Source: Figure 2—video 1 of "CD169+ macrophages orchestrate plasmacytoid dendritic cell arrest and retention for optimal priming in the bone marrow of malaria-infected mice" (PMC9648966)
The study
The authors use intravital two-photon microscopy of tibial bone marrow in living, anaesthetised mice to study plasmacytoid dendritic cells (pDCs) and CD169+ macrophages (MP) during blood-stage infection with the lethal malaria parasite Plasmodium yoelii YM (Py YM).

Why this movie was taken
It is part of the basic comparison of pDC behaviour with and without infection. Two panels play side by side: left, uninfected wild-type (WT); right, WT 36 h after Py YM infection. Both use PTCRA-EGFP reporter mice. Green is EGFP, reporting pDCs; red is anti-CD169-PE antibody, injected intravenously 16 h before imaging to label CD169+ MP. Many objects look yellow or orange; the caption does not explain this overlap. Per the methods, stacks used 5 µm slices over 50 µm depth, and contrast and saturation were enhanced for the movies. The clock in each panel (h:mm:ss) runs from 0 to about 1 h; the frame interval is not stated. Scale bar 40 µm.

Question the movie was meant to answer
How do pDCs behave in the bone marrow of uninfected and infected mice, in movement, shape and position relative to CD169+ MP?

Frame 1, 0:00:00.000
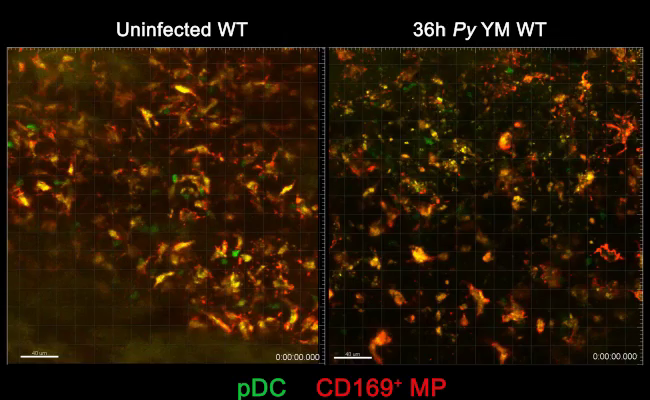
The bone marrow houses plasmacytoid dendritic cells (pDCs), rare sentinels that can release large amounts of type I interferon after sensing nucleic acids, among resident CD169+ macrophages. In other work, these macrophages support blood-forming niches and red-cell maturation and clear dying cells, so they are well placed to take up parasite material carried in blood. pDCs arise in marrow and patrol it at about 4 µm/min [PMC11254756]. The experiment asks whether blood-stage malaria changes how pDCs move, what shape they take and how they sit relative to macrophages.

In the uninfected marrow, CD169-labelled macrophages form a dense meshwork of elongated, branching bodies. The EGFP-only cells, probably pDCs, are sparse, compact and roughly 10 µm across or less, and several lie beside macrophage processes. At 36 h of infection, macrophages look more separated, many of them chunky and some still branched, and small double-signal fragments are about twice as numerous. EGFP-only cells are similar in number to the uninfected field, though fewer are bright.

Double-signal bodies cannot be counted as pDCs: macrophage autofluorescence, engulfed EGFP or overlap in depth could all contribute. These are different mice and fields, so infection may not explain every difference, and one time point says nothing about motility or lasting contact.

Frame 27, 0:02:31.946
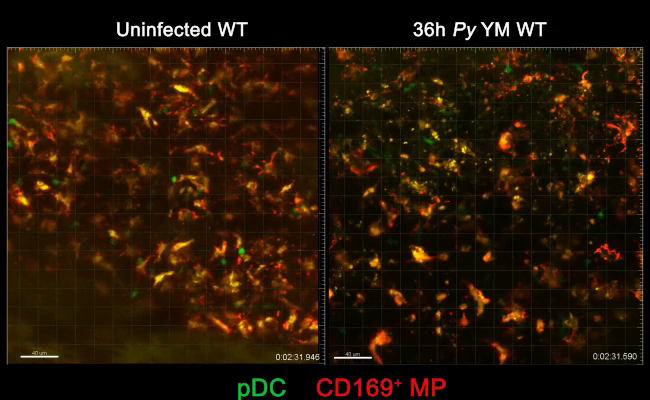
Over two and a half minutes, the uninfected marrow shows pDCs that mix crawling with pausing against a nearly fixed macrophage network. Because the macrophages hold position, the pDC shifts are cell migration and not tissue drift. The bright EGFP-only cell near the left edge travels steadily for roughly 20 µm, about 8 µm/min in projection, a pace consistent with amoeboid, actomyosin-driven crawling. The bright cell in the lower cluster moves only about 7 µm, mostly in the first minute, then rounds up and stays beside macrophage processes. Its neighbour and the cell above barely move. Such pauses could reflect adhesion or local cues, but proximity does not prove contact. A dim, elongated EGFP patch fades, perhaps as a cell leaves the imaged depth.

In the infected marrow, several EGFP-only cells stay near their starting sites. One brightens about 10 µm from an earlier dim signal, so migration or a change in depth is possible. General arrest cannot yet be claimed.

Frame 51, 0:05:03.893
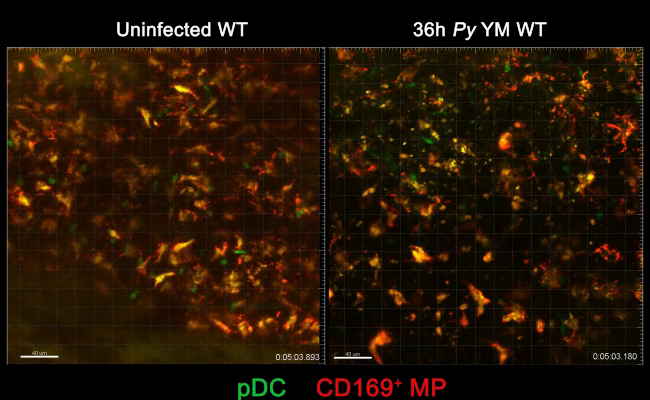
In the uninfected marrow, pDCs change shape without travelling far, so a pausing pDC is not inert. The bright cell in the lower cluster stays round, about 7 µm across, until nearly four minutes. Over the next minute it flattens into a spindle roughly 11 µm long while its centre shifts only 2–3 µm. The pDC beside the arched macrophage also elongates, then dims. Cortical actomyosin probably drives this remodelling, perhaps as the cells repolarise or squeeze between macrophage processes, though rotation or partial movement out of the imaged depth could add to it. The nearby dimmer pDC barely changes, and the earlier fast crawler at the left edge is no longer distinct, so its track cannot be extended.

In the infected marrow, the isolated pDC on the right stays within a few micrometres and fades. EGFP patches among the double-signal fragments brighten and shift over short distances, but their identities are hard to follow. Macrophages hold position in both mice. Restricted pDC movement during infection remains possible, not established.

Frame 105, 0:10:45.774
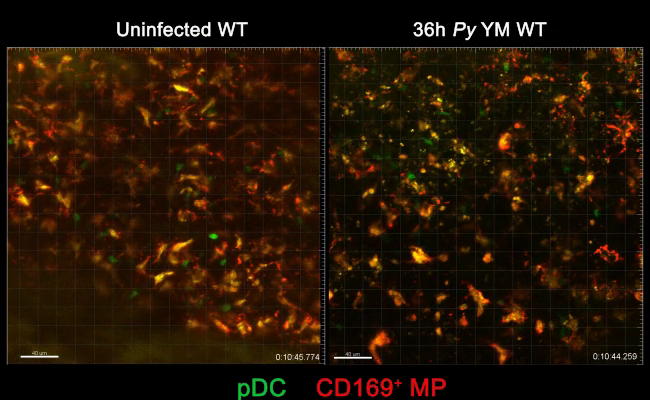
In the uninfected marrow, the bright pDC ends its pause and crawls out of the lower macrophage cluster, so its stay there was temporary. It first moves along the long axis of its earlier spindle, which supports repolarisation as the cause of that elongation, then turns into a space with less CD169 signal. It covers about 30 µm net in under six minutes, roughly 4–10 µm/min, slowing as it passes a macrophage process and fastest just afterward. Its body shifts from spindle to rounded, irregular and then compact, as expected of amoeboid cells squeezing through gaps with little lasting adhesion. Its dimmer neighbour stays put, so local mobility probably reflects each cell's state as well as the shared surroundings.

In the infected marrow, pDCs also differ from one another, so infection has not stopped all of them. One enters from the field edge above a large branched macrophage and crawls about 18 µm in a little over three minutes, near 6 µm/min, then stalls for about two minutes. The pDC at the edge of the double-signal fragments brightens but stays within about 5 µm, a spindle-shaped one nearby holds its site, and the isolated one shifts only a few micrometres. Restricted movement can describe some infected pDCs here, not all.

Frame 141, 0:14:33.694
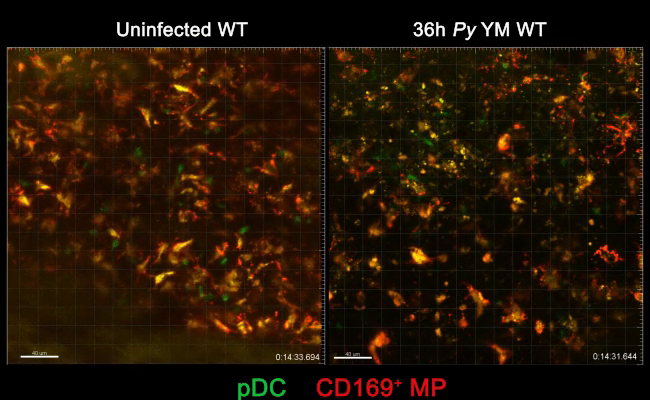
In the uninfected marrow, the bright pDC turns and crosses the gap between macrophages, so leaving one macrophage cluster did not end its search. It first shifts a few micrometres the other way, then moves about 32 µm net in under four minutes. It averages roughly 8–9 µm/min, with its longest strides in the last 75 seconds. It ends elongated beside the tip of an upright macrophage process, consistent with amoeboid crawling with quick changes of polarity. Its EGFP dims along the way, probably because it sinks or spreads rather than loses reporter. The lower pDC advances about 10 µm, and a second EGFP-positive cell appears about 20 µm away, probably arriving from another depth.

In the infected marrow, the pDC that came in from the field edge leaves its stall, doubles back about 13 µm and settles over the arms of the branched macrophage, where it stays for the last two minutes. A mobile infected pDC thus stops at a macrophage; overlap in projection fits contact but does not prove it. The pDC beside the double-signal fragments dims but stays within several micrometres, and the isolated one remains in place. Arrest is the commoner behaviour here, with at least one clear exception.

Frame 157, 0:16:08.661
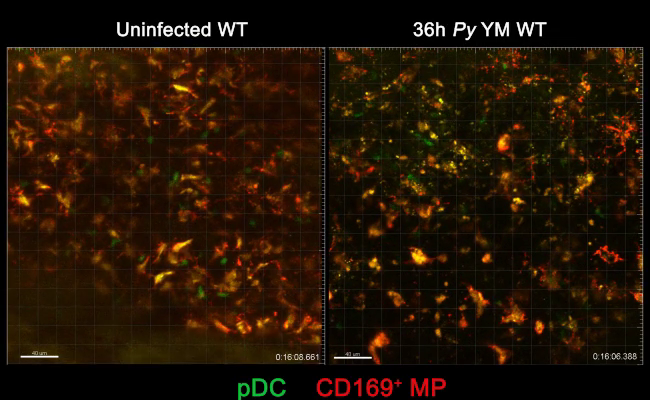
In the uninfected marrow, pDCs trade roles: the traveller stalls while others set off, so each cell seems to alternate between crawling and pausing. The traveller advances about 6 µm in 20 seconds, stops near the tip of the upright macrophage process and becomes compact, then moves about 9 µm onward while fading, which supports movement in depth over reporter loss. In the upper marrow, a pDC lingers for nearly a minute and brightens, and within 40 seconds EGFP lies about 15 µm away. For one time point in between, two separate bodies are visible together, so a second cell entering the imaged depth, or one cell drawn out across the gap, is likelier than a burst of very fast crawling. Another pDC slides about 10 µm along the ends of stacked macrophages, shortening from a spindle. Lower pDCs mostly reshape in place.

In the infected marrow, the pDC over the branched macrophage stays there while its EGFP fades, extending that stop to more than three minutes. The isolated pDC still holds position. Among the outer fragments an EGFP-positive cell brightens and begins a small shift, too short yet to call migration.

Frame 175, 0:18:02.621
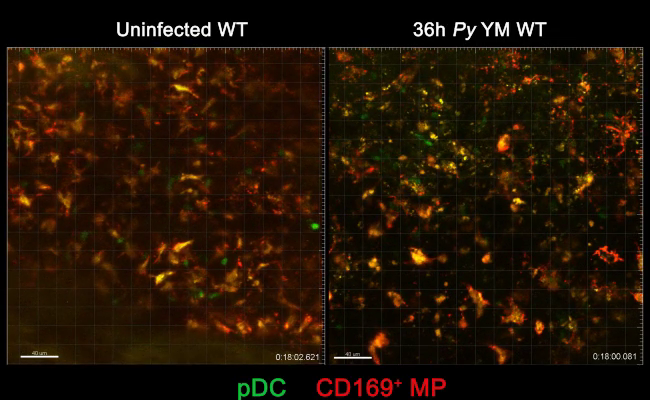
In the uninfected marrow, a brightly EGFP-positive round cell joins the imaged tissue within about 20 seconds, and crawling cannot explain so sudden an arrival. It is about 7 µm across, much brighter than its neighbours, and appears complete about 12 µm inside the field edge with no trail, a distance too great for a crawling cell to cover in that time. It probably rose from another depth or was carried in by blood flow and slowed, although no vessel is labelled to test this. Over the next minute it stays round and shifts only about 5 µm, in a space with little CD169 signal, so a pDC can be nearly still without an obvious macrophage beside it.

The right-hand pDC of the lower pair slides about 8 µm toward its neighbour, at roughly 4–5 µm/min, while the neighbour stays put. The pDC beside the stacked macrophages fades in place.

In the infected marrow, one pDC among the outer fragments creeps about 7 µm, near 3–4 µm/min, on a straight course. EGFP reappears just outside the branched macrophage, about 12 µm from where the visiting pDC faded, so that cell has probably left. The spindle-shaped and isolated pDCs stay in place. Slow crawling and arrest coexist.

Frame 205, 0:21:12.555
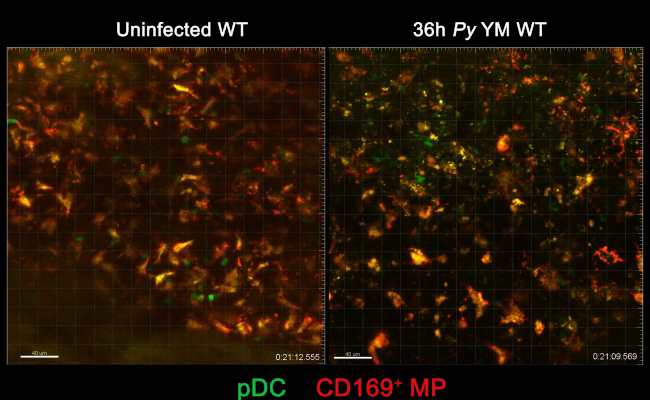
In the uninfected marrow, pDCs keep switching between crawling and pausing, and the bright round newcomer proves to be motile. It crawls at least 6 µm in about a minute and crosses the edge of the imaged field, so its EGFP disappears through exit and not reporter loss.

A pDC above the stacked macrophages does the reverse: it covers about 8 µm in the first minute, then slows to a halt, rounds up and brightens. The right-hand pDC of the lower pair also becomes compact and holds for over two minutes, roughly 15 µm from its neighbour. Both probably lose front–rear polarity as they stop. An elongated EGFP-positive cell enters at the opposite edge.

In the infected marrow, two dim pDCs keep crawling, each only about 3–4 µm/min: one among the outer fragments continues its course for about 9 µm, and the one that probably left the branched macrophage moves about 13 µm farther from it. That visit therefore looks transient. By contrast, the EGFP-positive cells deeper among the fragments stay within several micrometres while reshaping and changing brightness, and the lower one becomes round. pDCs that stay put there still seem able to remodel, so they are not inert.

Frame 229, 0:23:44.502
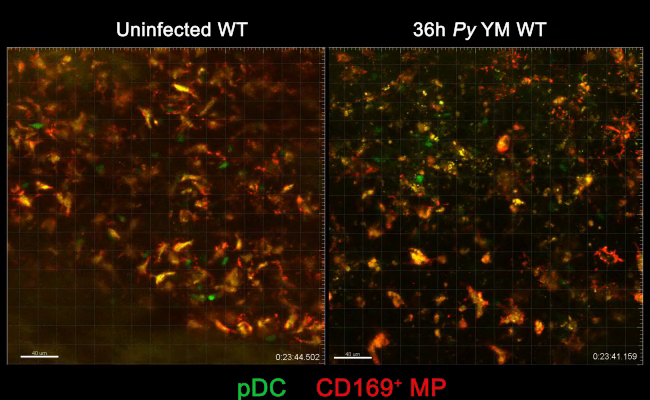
In the uninfected marrow, one pDC holds its course while others stay parked, so the pDCs do not move in step. The elongated pDC that entered at the edge crawls inward for roughly 25 µm in two and a half minutes, about 10 µm/min, nearing a macrophage group. It stays elongated along its path, as expected if actomyosin keeps a stable front and rear. The bright right-hand pDC of the lower pair, by contrast, has now held its place for more than four minutes, with its dimmer neighbour beside it.

The pDC above the stacked macrophages dims within a few micrometres of its stopping point, probably changing depth. An elongated EGFP-positive cell farther right brightens almost in place over the last minute, beside CD169-labelled processes, so it probably rises into the imaged tissue.

In the infected marrow, the EGFP-positive cells deep among the fragments stay within a few micrometres, the upper one dimming. The pDC in the outer fragments keeps crawling, about 12 µm at 4–5 µm/min, and has now covered more than 25 µm along a gently curving path. Infection therefore leaves some pDCs able to travel, at about half the pace of the uninfected crawler seen in the same interval.

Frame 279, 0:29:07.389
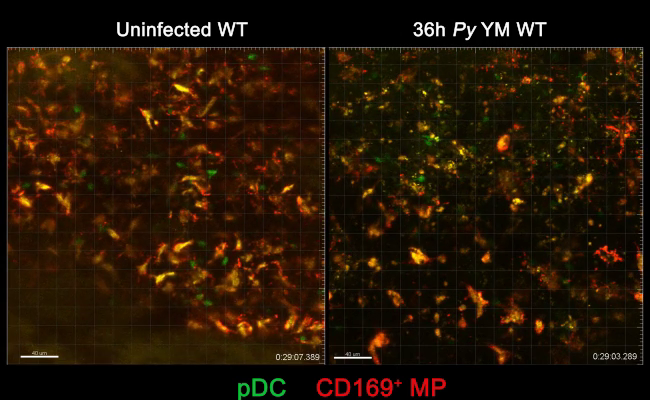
In the uninfected marrow, two pDCs take the same route one behind the other, so the paths between macrophages can be shared. The first crawls about 40 µm in five minutes toward the stacked macrophages and on past them. The second appears near the first one's starting point, follows about 15 µm behind for roughly 20 µm at 9–10 µm/min, then stops beside the stack and becomes a wedge. The route may follow matrix or a vessel wall, or a cue that both cells sense; nothing labelled here tells these apart.

Other pDCs also crawl. One slides roughly 30 µm beneath the lowest macrophage row, about 6 µm/min, and the dimming pDC that came in from the edge probably goes about 40 µm farther before stopping among macrophages. Another, inside the lower group, stays within a few micrometres, and the bright one of the lower pair shifts only about 5 µm late on.

In the infected marrow, the crawling pDC slows to a stop after about 30 µm in all, and fades. The lower pDC among the fragments stays within about 5 µm. Beside the upper one, a second EGFP-positive cell is drawn into a thin spindle and its brightest part shifts about 15 µm, an elongated shape less common among the uninfected pDCs.

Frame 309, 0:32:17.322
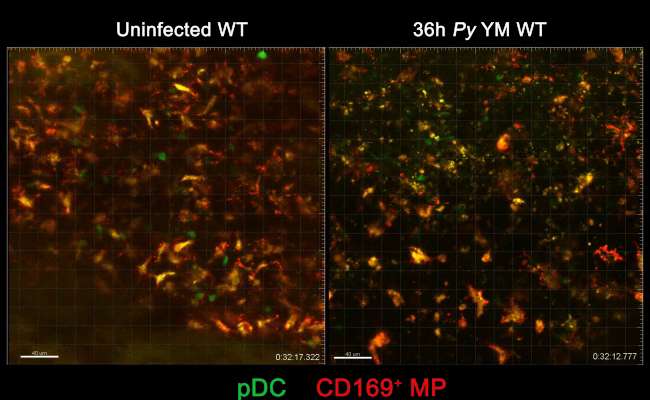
In the uninfected marrow, a pDC reverses course: after about 40 seconds in place, the wedge-shaped cell beside the stacked macrophages crawls back the way it came, about 17 µm in a minute, becomes compact and fades. Its stay beside those macrophages was brief, which argues against firm adhesion, and the turn suggests repolarisation at the stop. A pDC above the lower macrophage cluster moves about 12 µm in short steps, while another inside the cluster holds its place. Near the upper edge, a pDC moves about 10 µm, rounds up and brightens.

In the last 40 seconds, several parked pDCs fade while several macrophages dim or change outline together. A small tissue or focus shift in depth explains this better than simultaneous cell departures, and it may also help a faint, elongated pDC appear as a bright, round one.

In the infected marrow, the spindle beside the upper fragments stretches to roughly 20–25 µm and bridges the gap toward the next fragment group, while its EGFP-positive neighbour keeps its site. This looks like a pDC squeezing slowly out of the cluster. The lower pDC stays within a few micrometres, now for more than eleven minutes at that spot.

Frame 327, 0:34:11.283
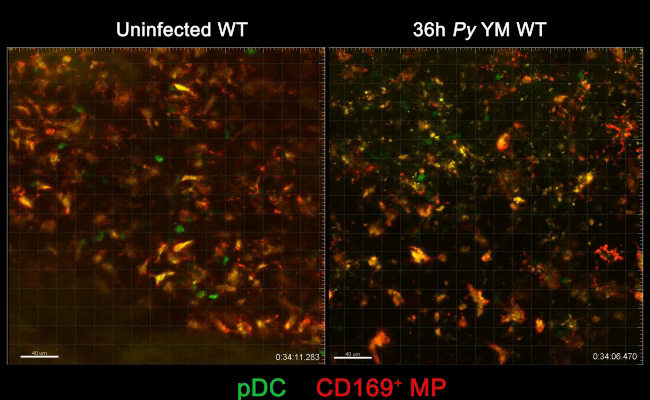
In the uninfected marrow, some pDCs patrol slowly and steadily while others stay parked, so bursts are not their only way of moving. The pDC above the lower macrophage cluster moves about 13 µm along the cluster's upper margin, near 7 µm/min, changing shape without a long stop. Farther up, a faint pDC covers about 15 µm at a similar pace, brightening briefly and then dimming, probably as its depth changes. Nearby macrophages shift only a micrometre or two, so this is cell migration. The bright pDC near the upper edge is largely lost from view by crawling across it.

The lower pair holds position, though its right-hand member brightens and flattens, while the pDC inside the cluster also stays put. Sharing a macrophage-rich neighbourhood therefore does not set one motility state.

In the infected marrow, the stretched pDC completes its exit from the upper fragments: its rear draws away from its neighbour and its centre advances about 8 µm in two minutes. A second dim pDC nearby also begins to move, by about 5 µm. The lower pDC and the remaining upper one do not travel. Infected pDCs in one patch thus differ in state, as uninfected ones do, but the movers are slower.

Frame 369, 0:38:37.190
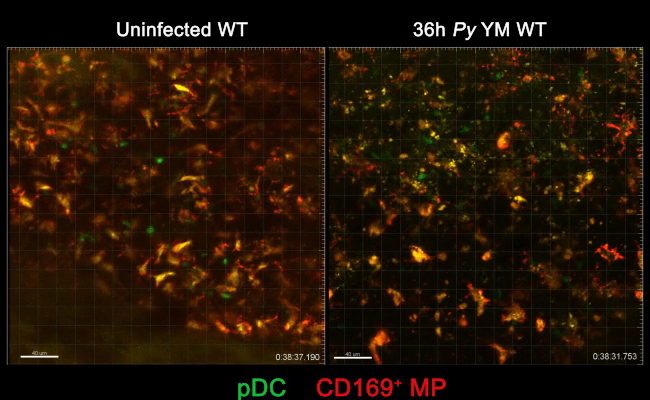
In the uninfected marrow, long-parked pDCs resume crawling, so a long stop is a reversible state. The right-hand pDC of the lower pair stretches along its path, then shifts roughly 13 µm farther into the macrophage cluster, still elongated. Its stretching before displacement fits actomyosin-driven repolarisation. Its neighbour dims until it is hard to follow.

The patrolling pDC above the cluster probably continues about 30 µm along the same course. It dims midway, then reappears and barely moves over the last minute, though that gap in the track leaves room for a different cell. By contrast, the compact pDC in the sparser central space and the one inside the cluster stay within 2–3 µm.

In the infected marrow, two pDCs keep crawling. One moves about 17 µm in under four minutes, near 5 µm/min, to the edge of a fragment group and fades. The one that left the upper fragments covers about 12 µm, under 3 µm/min, rounding up into a space with little CD169 signal. The lower pDC has kept its site for about 17 minutes, and the upper spindle has not left its place. Some infected pDCs are durably arrested, while others still crawl slowly.

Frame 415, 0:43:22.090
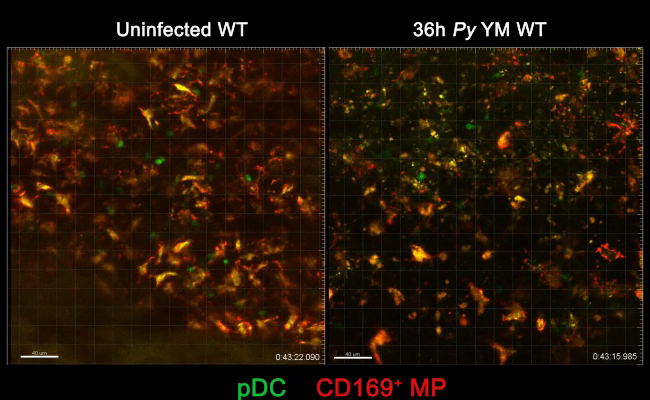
In the uninfected marrow, most traceable pDCs are now parked, which narrows the contrast with infection. The compact pDC in the sparser central space and the one inside the lower macrophage cluster stay within 2–3 µm, extending their stops to about nine minutes. The central cell still flattens and changes outline, so its cortex probably remains active without driving travel. The presumed patroller holds for over three minutes, then drifts about 5 µm and dims.

Below the cluster, the spindle-shaped pDC that left the lower pair advances about 9 µm more before fading. Another EGFP-positive cell then appears roughly 30 µm away within 40 seconds, too far for the crawling seen so far, so it is probably a different cell. Farther right, a pDC brightens beside macrophage processes, perhaps rising into view.

In the infected marrow, the slow crawler that left the upper fragments moves about 5 µm more and stops short of the large macrophage, brightening, dimming and brightening again at that spot. The lower pDC among the fragments turns from dim and spread to bright and compact at the site it has kept for about 22 minutes. Long confinement is thus compatible with shape change, and arrest can follow a slow migration.

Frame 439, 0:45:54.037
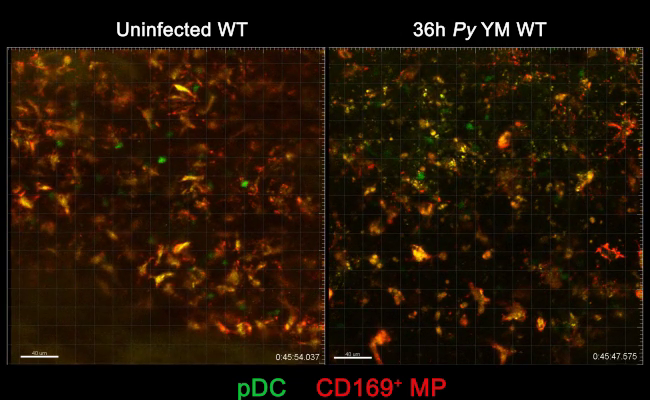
In the uninfected marrow, the pDCs remain mostly parked but keep remodelling, so stopping again separates from loss of cortical activity. The pDC beside the right-hand macrophage processes stays a dim spindle for over a minute. It then rounds up, brightens and drifts about 6 µm, mostly in the second half, at only around 5 µm/min. It probably gathers its body as it rises further into the imaged depth, which would explain the stronger EGFP without new reporter synthesis. The central pDC draws in its irregular outline and shifts only 2–3 µm, extending its stop beyond eleven minutes. The pDC inside the lower cluster holds position, then fades in place within the last minute, more likely by changing depth than by crawling away. Near the upper edge, a dim pDC edges about 5 µm around the tail of a bright macrophage.

In the infected marrow, the lower pDC among the fragments keeps its site, for about 25 minutes now, and the upper spindle also stays. The pDC that stopped short of the large macrophage holds within a few micrometres. Another near the upper edge creeps about 4–5 µm, stretched along its path. Because uninfected pDCs also barely travel here, this interval alone does not separate the two mice.

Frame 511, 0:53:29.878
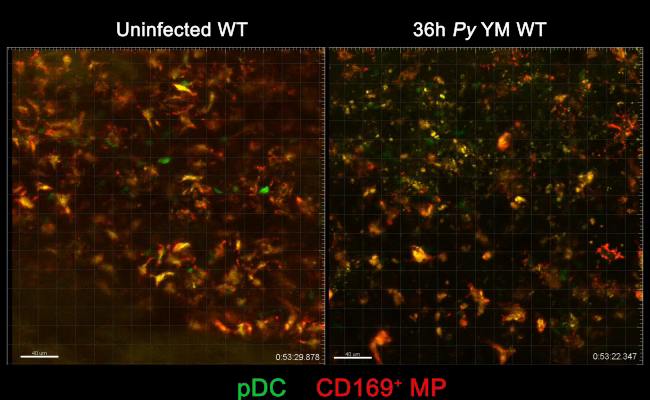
In the uninfected marrow, pDCs move between macrophages and one comes to lie along a macrophage body. The pDC beside the right-hand processes travels about 22 µm in seven and a half minutes. It shifts only about 7 µm in the first half, briefly becoming irregular, then slips across the CD169-labelled processes at around 4–5 µm/min, dims as it does so and ends bright and elongated on the far side, as expected of a cell squeezing past. Near the upper edge, a dim pDC circles the tail of a bright, elongated macrophage, then moves about 10 µm along its flank in the last two minutes, brightening against it. The central pDC stays within 2–3 µm, now for almost 19 minutes, while flattening and dimming. A long stop is therefore not peculiar to infection.

In the infected marrow, the lower pDC among the fragments leaves its site after a stay of about 28 minutes: it flattens, slides about 9 µm along the fragment patch and fades. The pDC near the large macrophage creeps about 12 µm while dimming, less than 2 µm/min, and another near the upper edge glides about 12 µm at a similar pace. The upper spindle stays. Slow movement fits these cells better than complete arrest.

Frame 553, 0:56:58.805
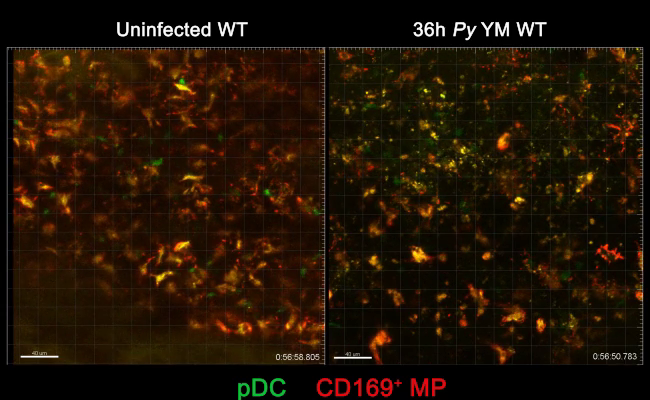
In the uninfected marrow, the central pDC leaves a stop of roughly 20 minutes, so even a very long pause does not mean permanent arrest. It first becomes lobed almost in place, then creeps about 8–9 µm, mostly after the first minute and at only around 3 µm/min, while spreading and lengthening. Cortical protrusion probably precedes net displacement as it re-establishes a front and rear.

The upper pDC stays pressed along the flank of the bright macrophage for the whole interval. It lies flat against it, shifts only about 4 µm and ends rounder, the most sustained close apposition seen in this field, though projection cannot prove contact. The bright pDC on the right ends its crawl beside macrophage processes, shifts only about 3 µm, rounds up, briefly elongates across its earlier axis, then looks smaller and dimmer, probably partly leaving the imaged depth. Near it, an elongated EGFP-positive cell emerges at the field edge.

In the infected marrow, the dim EGFP-positive cells show no clear long-range track; the spindle by the upper fragments and the former slow crawler both keep their places. Restricted movement remains plausible, but this interval's slow uninfected pDCs add little contrast.

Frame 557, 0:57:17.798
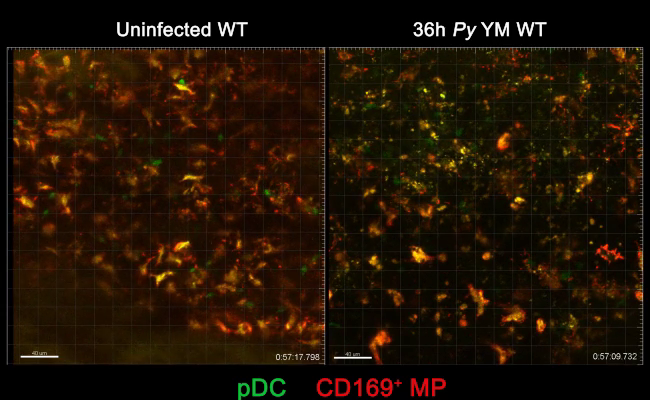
Over only 19 seconds, the pDCs in both mice hold position to within about 2–3 µm, with one new time point to judge them by. At the 8–10 µm/min of the fastest sustained crawlers seen earlier, a pDC would cover only about 3 µm, so this stillness cannot be read as arrest.

In the uninfected marrow, the central pDC looks smaller and dimmer almost in place, so its slow departure gains no further support. The pDC to its right stays beside macrophage processes and dims a little, and the upper one remains against its macrophage. These changes could reflect slight reshaping or depth shifts, and are too small and brief to count as reporter loss.

In the infected marrow, the dim EGFP-positive patches stay among the double-signal fragments. The case for restricted movement rests on the longer record: several infected pDCs kept one site for tens of minutes, and those that crawled mostly did so at 2–5 µm/min. It is weakened by the long pauses in the uninfected mouse.

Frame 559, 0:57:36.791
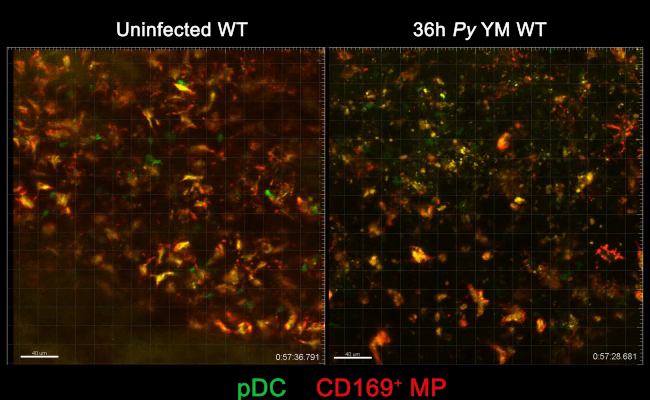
Within 19 seconds, the uninfected pDCs regain EGFP brightness almost in place, too fast for new reporter synthesis. Several macrophages around them, especially in the upper and central marrow, brighten and sharpen at the same moment, so a small shift of the tissue through the imaged depth probably explains most of the change. The right-hand pDC stays within about 2 µm beside its macrophage processes while becoming much brighter.

The central pDC now shows two parts: its earlier bright body and a broad, dimmer lobe reaching about 9 µm farther along the direction in which it had been creeping. The lobe may be a leading protrusion brought into view by the depth shift, which would support a slow departure, but a second cell lying beside it is also possible.

In the infected marrow, macrophages and dim EGFP-positive patches show no clear change. This brief interval adds nothing to the case for restricted movement.

